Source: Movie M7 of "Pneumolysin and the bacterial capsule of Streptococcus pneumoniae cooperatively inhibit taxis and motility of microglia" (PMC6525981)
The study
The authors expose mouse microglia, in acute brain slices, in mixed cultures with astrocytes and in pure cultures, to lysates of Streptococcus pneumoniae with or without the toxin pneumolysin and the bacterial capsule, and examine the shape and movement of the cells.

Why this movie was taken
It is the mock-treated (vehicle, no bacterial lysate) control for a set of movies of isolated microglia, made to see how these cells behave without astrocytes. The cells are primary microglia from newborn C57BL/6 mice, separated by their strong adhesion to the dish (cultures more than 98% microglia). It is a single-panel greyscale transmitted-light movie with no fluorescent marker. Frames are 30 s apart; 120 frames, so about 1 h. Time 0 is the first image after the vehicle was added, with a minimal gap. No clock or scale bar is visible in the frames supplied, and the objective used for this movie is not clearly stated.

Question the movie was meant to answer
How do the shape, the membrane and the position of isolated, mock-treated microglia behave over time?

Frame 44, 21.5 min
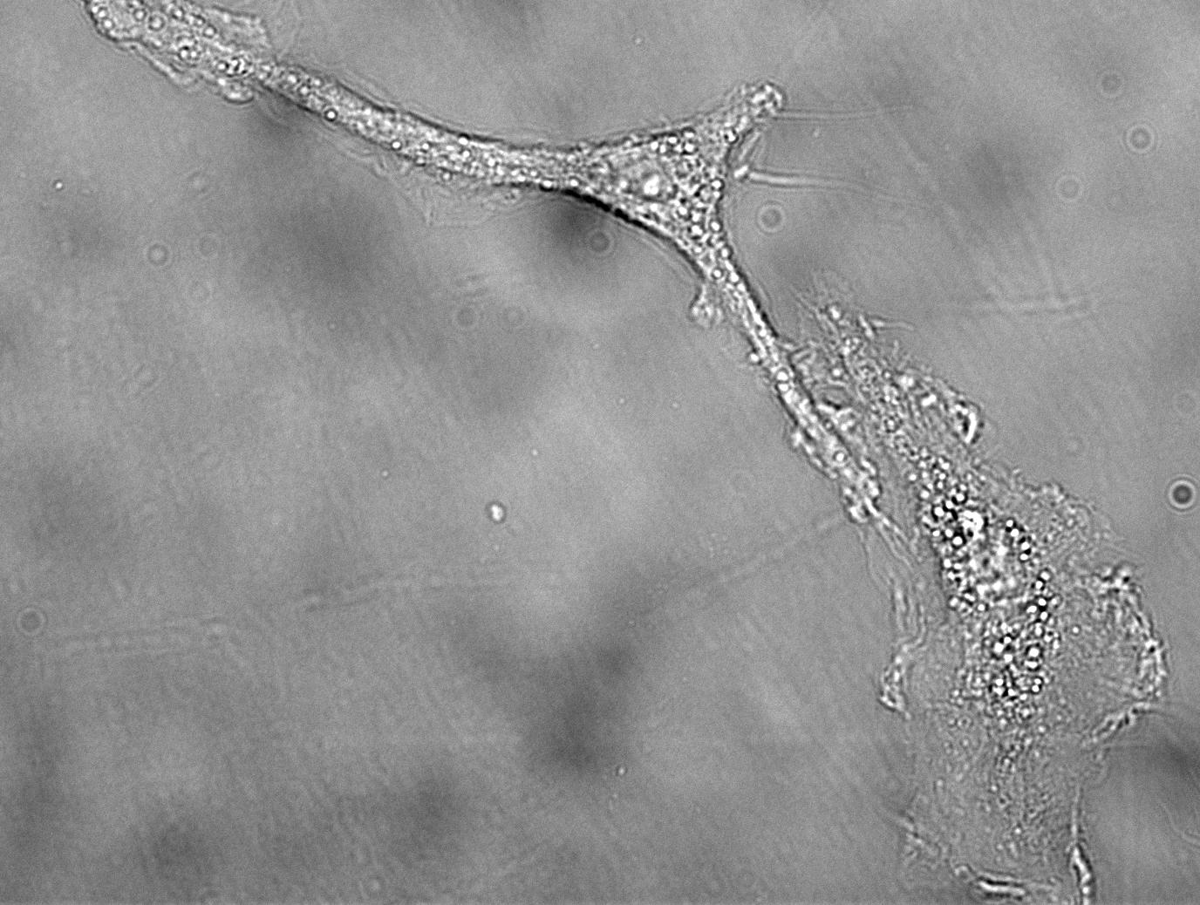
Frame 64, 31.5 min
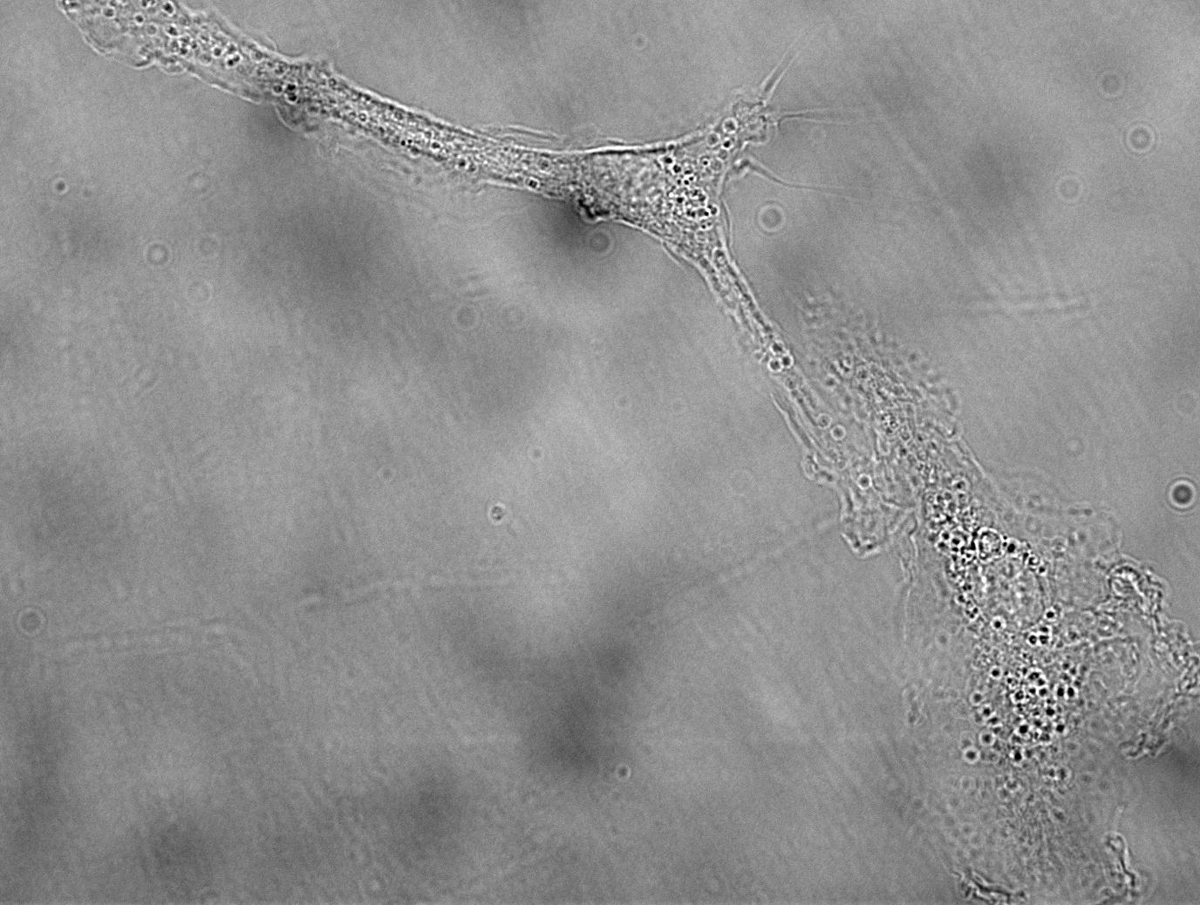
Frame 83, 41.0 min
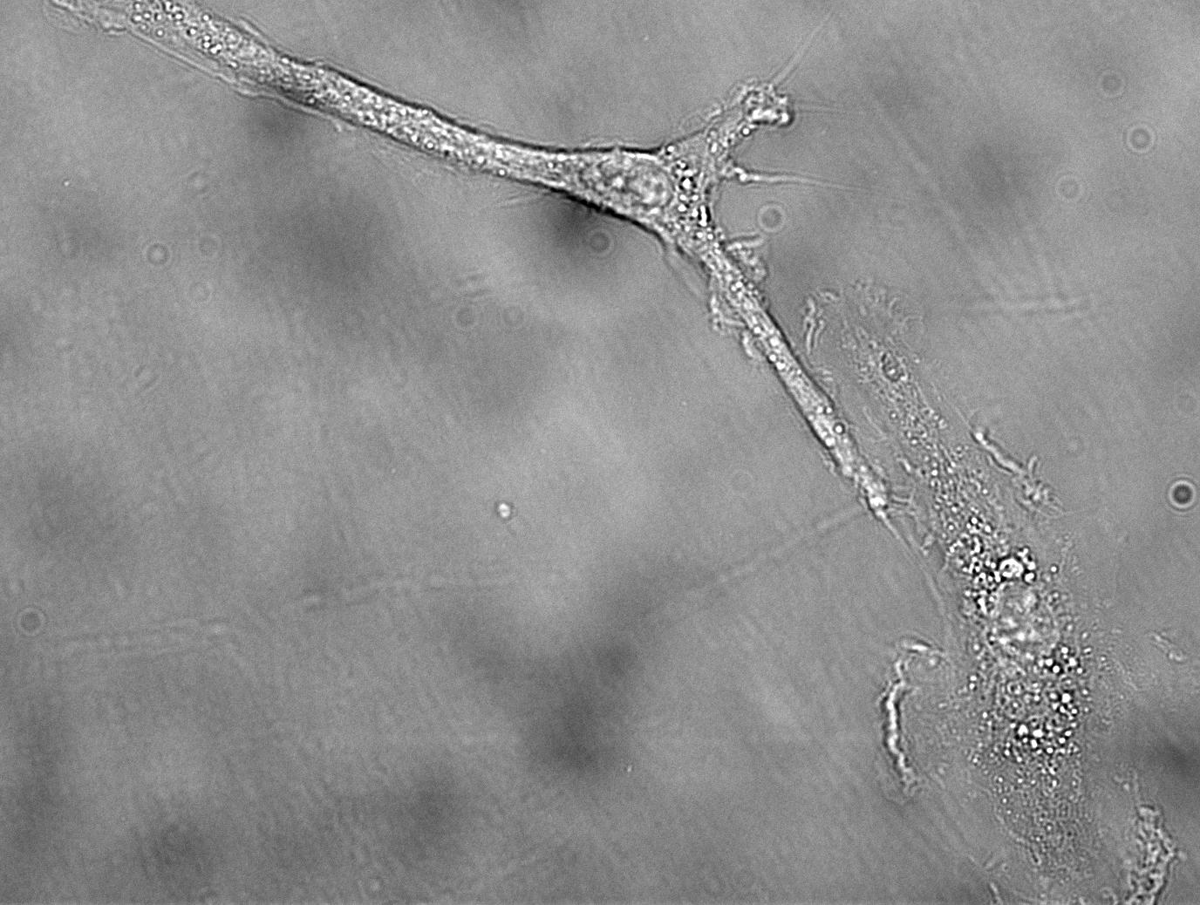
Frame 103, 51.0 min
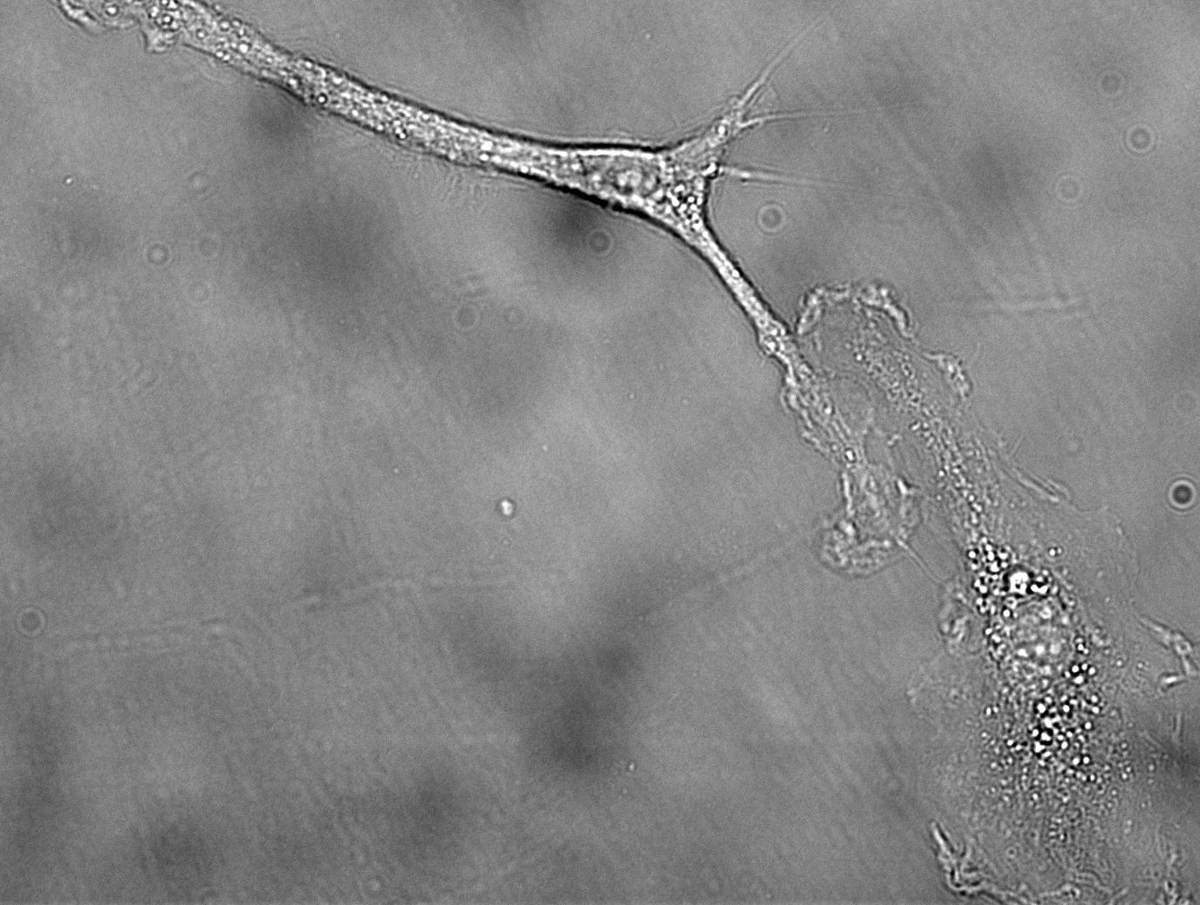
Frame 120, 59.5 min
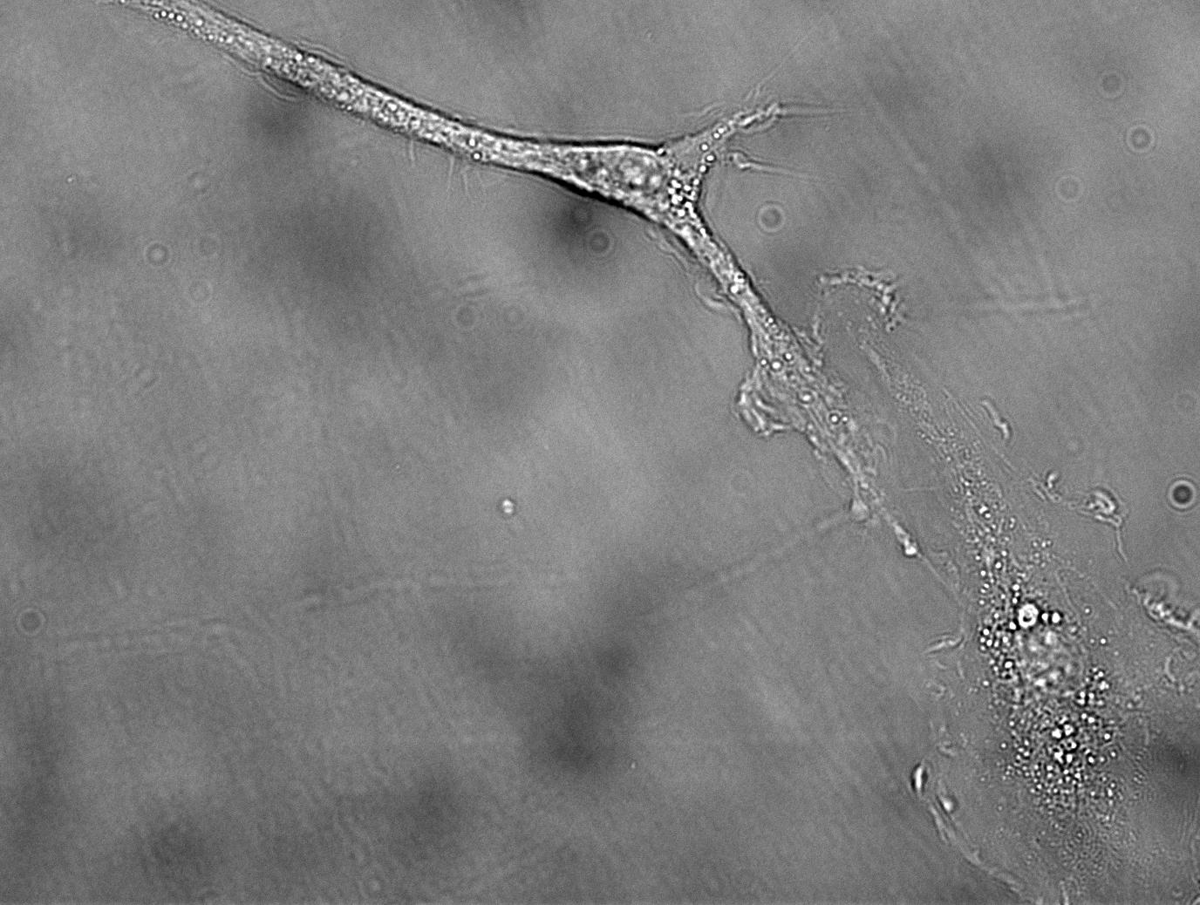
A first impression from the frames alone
Ruffling burst that appears to start near the body and move outward along both arms. Seen: small folds break out at the process base at 41 min. At 42.5 min knobbly folds sit on the body's upper surface and on both sides of the process base, and at 44 min the body outline bulges. By 44-45.5 min the base is bare and the process tip has fanned out. A flap opens on the opposite arm at 45.5 min, ruffles sit farther out on it at 47.5 min, and the flattened end fans at 49 min. The kymograph shows both body edges disturbed at about 42-44 min, with a smaller two-sided disturbance near 20 min. The notes treat these as separate local events. Inference: a cell-wide excitation, such as an actin wave, a Rac or calcium pulse, or a contraction-driven cytoplasmic surge, could spread from the body and feed each lamella in turn. This would make protrusion in a resting microglia partly a coordinated pulse and not only independent edge activity.

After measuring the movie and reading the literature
One ruffling burst that began at a tip
In one untreated microglial cell a burst of membrane folding near the nucleus is real, but in that one episode folding had already appeared near the tip of a long arm and then nearer the body over about eight minutes, so it was not shown to start at the body and spread out both arms.

Limits first. This is one cell and one episode; there is no second mock movie of isolated microglia, no actin or calcium signal, and no inhibitor. Tests of repetition and mechanism could not be run. A leave-out test went against a general rule of inward movement: without frames 63-104, direction on the long process disappears (z 0.2).

The cell is stretched between a thin process to the lower right and a thicker arm to the upper left. The first reader saw folding break out near the body and then farther out on both arms, and proposed a cell-wide pulse. The listed events are real: folds at the process base at 41-43 min, knobs on the body, a fanning process tip by 44 min, then a tuft and a broad lamella on the opposite arm at 45-49 min. Measured onsets give the same order: base frames 83-84, body 87-89, tip 89, outer left arm 94-95.

The interpretation fails when the same measurement is extended backwards. On the long process, folding was near the tip at frames 63-70, at mid-shaft by 73, at the lower base by 77-78 and at the upper base by 83. So in this episode the body was not the start, and nothing bridges base and tip before the tip fans. The tip fan is as well explained as a separate local event; a base-then-tip relay is not above chance.

I first took this for a general inward habit, because the whole-movie statistics were inward for every threshold. That claim is withdrawn. Individual folds on the process drift toward the body in 4 of 9 cases, or 4 of 13 at a higher threshold, with the rest still or moving away. The inward trend comes from the one episode. On the left arm two lag tests favour outward movement and the spectral test does not, so that half of the first reader's claim is unsettled, not excluded. One process in a lysate-treated movie was weakly inward (z -2.1).

The best account is ordinary patchy ruffling. The paper already says mock cells show small wave-like ruffles, and reports centre-directed ruffles only after D39 lysate. Its Fig. 5 shows this cell every 15 min, cropped above most of the process. Tip-to-core actin waves in microglia are published; neurons send waves from soma to tip and, with Arp2/3 blocked locally, from tip toward soma.

What remains is a single band that may have crossed the body into the opposite arm. It was picked after being seen, happened once, and gets 12%.

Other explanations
1. One wave crossing the cell, process tip to body to opposite arm (f67-100): 1 of 1 examined episodes, 0 other complete crossings identified. For: near-continuous slanted band; whole-axis z -3.5 to -4.9 in f63-104 and f61-120, -9.8 by lag test. Against: window chosen after seeing it; without it whole-axis z is -1.6 and f1-62 -1.8; apparent speed rises several-fold past the body; patches on the left arm appear together. About 12%.
2. Outward cell-wide pulse from the body (first reader's). For: body ruffles before the tip fan and outer left arm; left-arm outward lag. Against: folding at the process tip and mid-shaft 5-10 min earlier, no base-to-tip band, base-tip relay p 0.39, left-arm flap already present at f84-86. About 10%.
3. Refocusing, drift or neighbour overlap. Against: folds seen in sharp frames, measured on the side away from the neighbour, sign stable over thresholds. About 3%.

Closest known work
Nearest: PMC6705860 (passages opened). Crawling microglia: dorsal actin waves from behind the leading edge to the core, about 2.5 um/min, about 2 min period, plus 6 s peripheral ruffles. Same: cell type and tip-to-core direction. Different: broad lamellae; here one episode along a thin process, roughly 5-8 um/min, actin not imaged. Left as new: only this one episode and its possible continuation past the body.
PMC13538037 (passages opened): neurons, soma-initiated actin waves entering neurites, the closest precedent for the first reader's idea; with Arp2/3 blocked locally, retrograde waves ran from growth cone toward soma in 14 of 25. The passages read do not describe a wave crossing into the opposite neurite.
PMC5741660 (passages opened): neurite actin waves, base to tip, 2-3 um/min, 2-3 per hour.
PMC5372798 and PMC4289068 (openings only): soma-to-tip neuronal waves; circular dorsal ruffles as an active medium.

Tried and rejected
General inward rule on the process: rejected, z 0.2 without f63-104, and patches drift both ways. Repeated base-to-tip relay: looked plausible by eye, p 0.39. Outward left-arm wave: significant in checks, not in a check, so left unsettled. Whole-cell crossing wave: kept only as a rival, 1 event. Fixed period: not established.

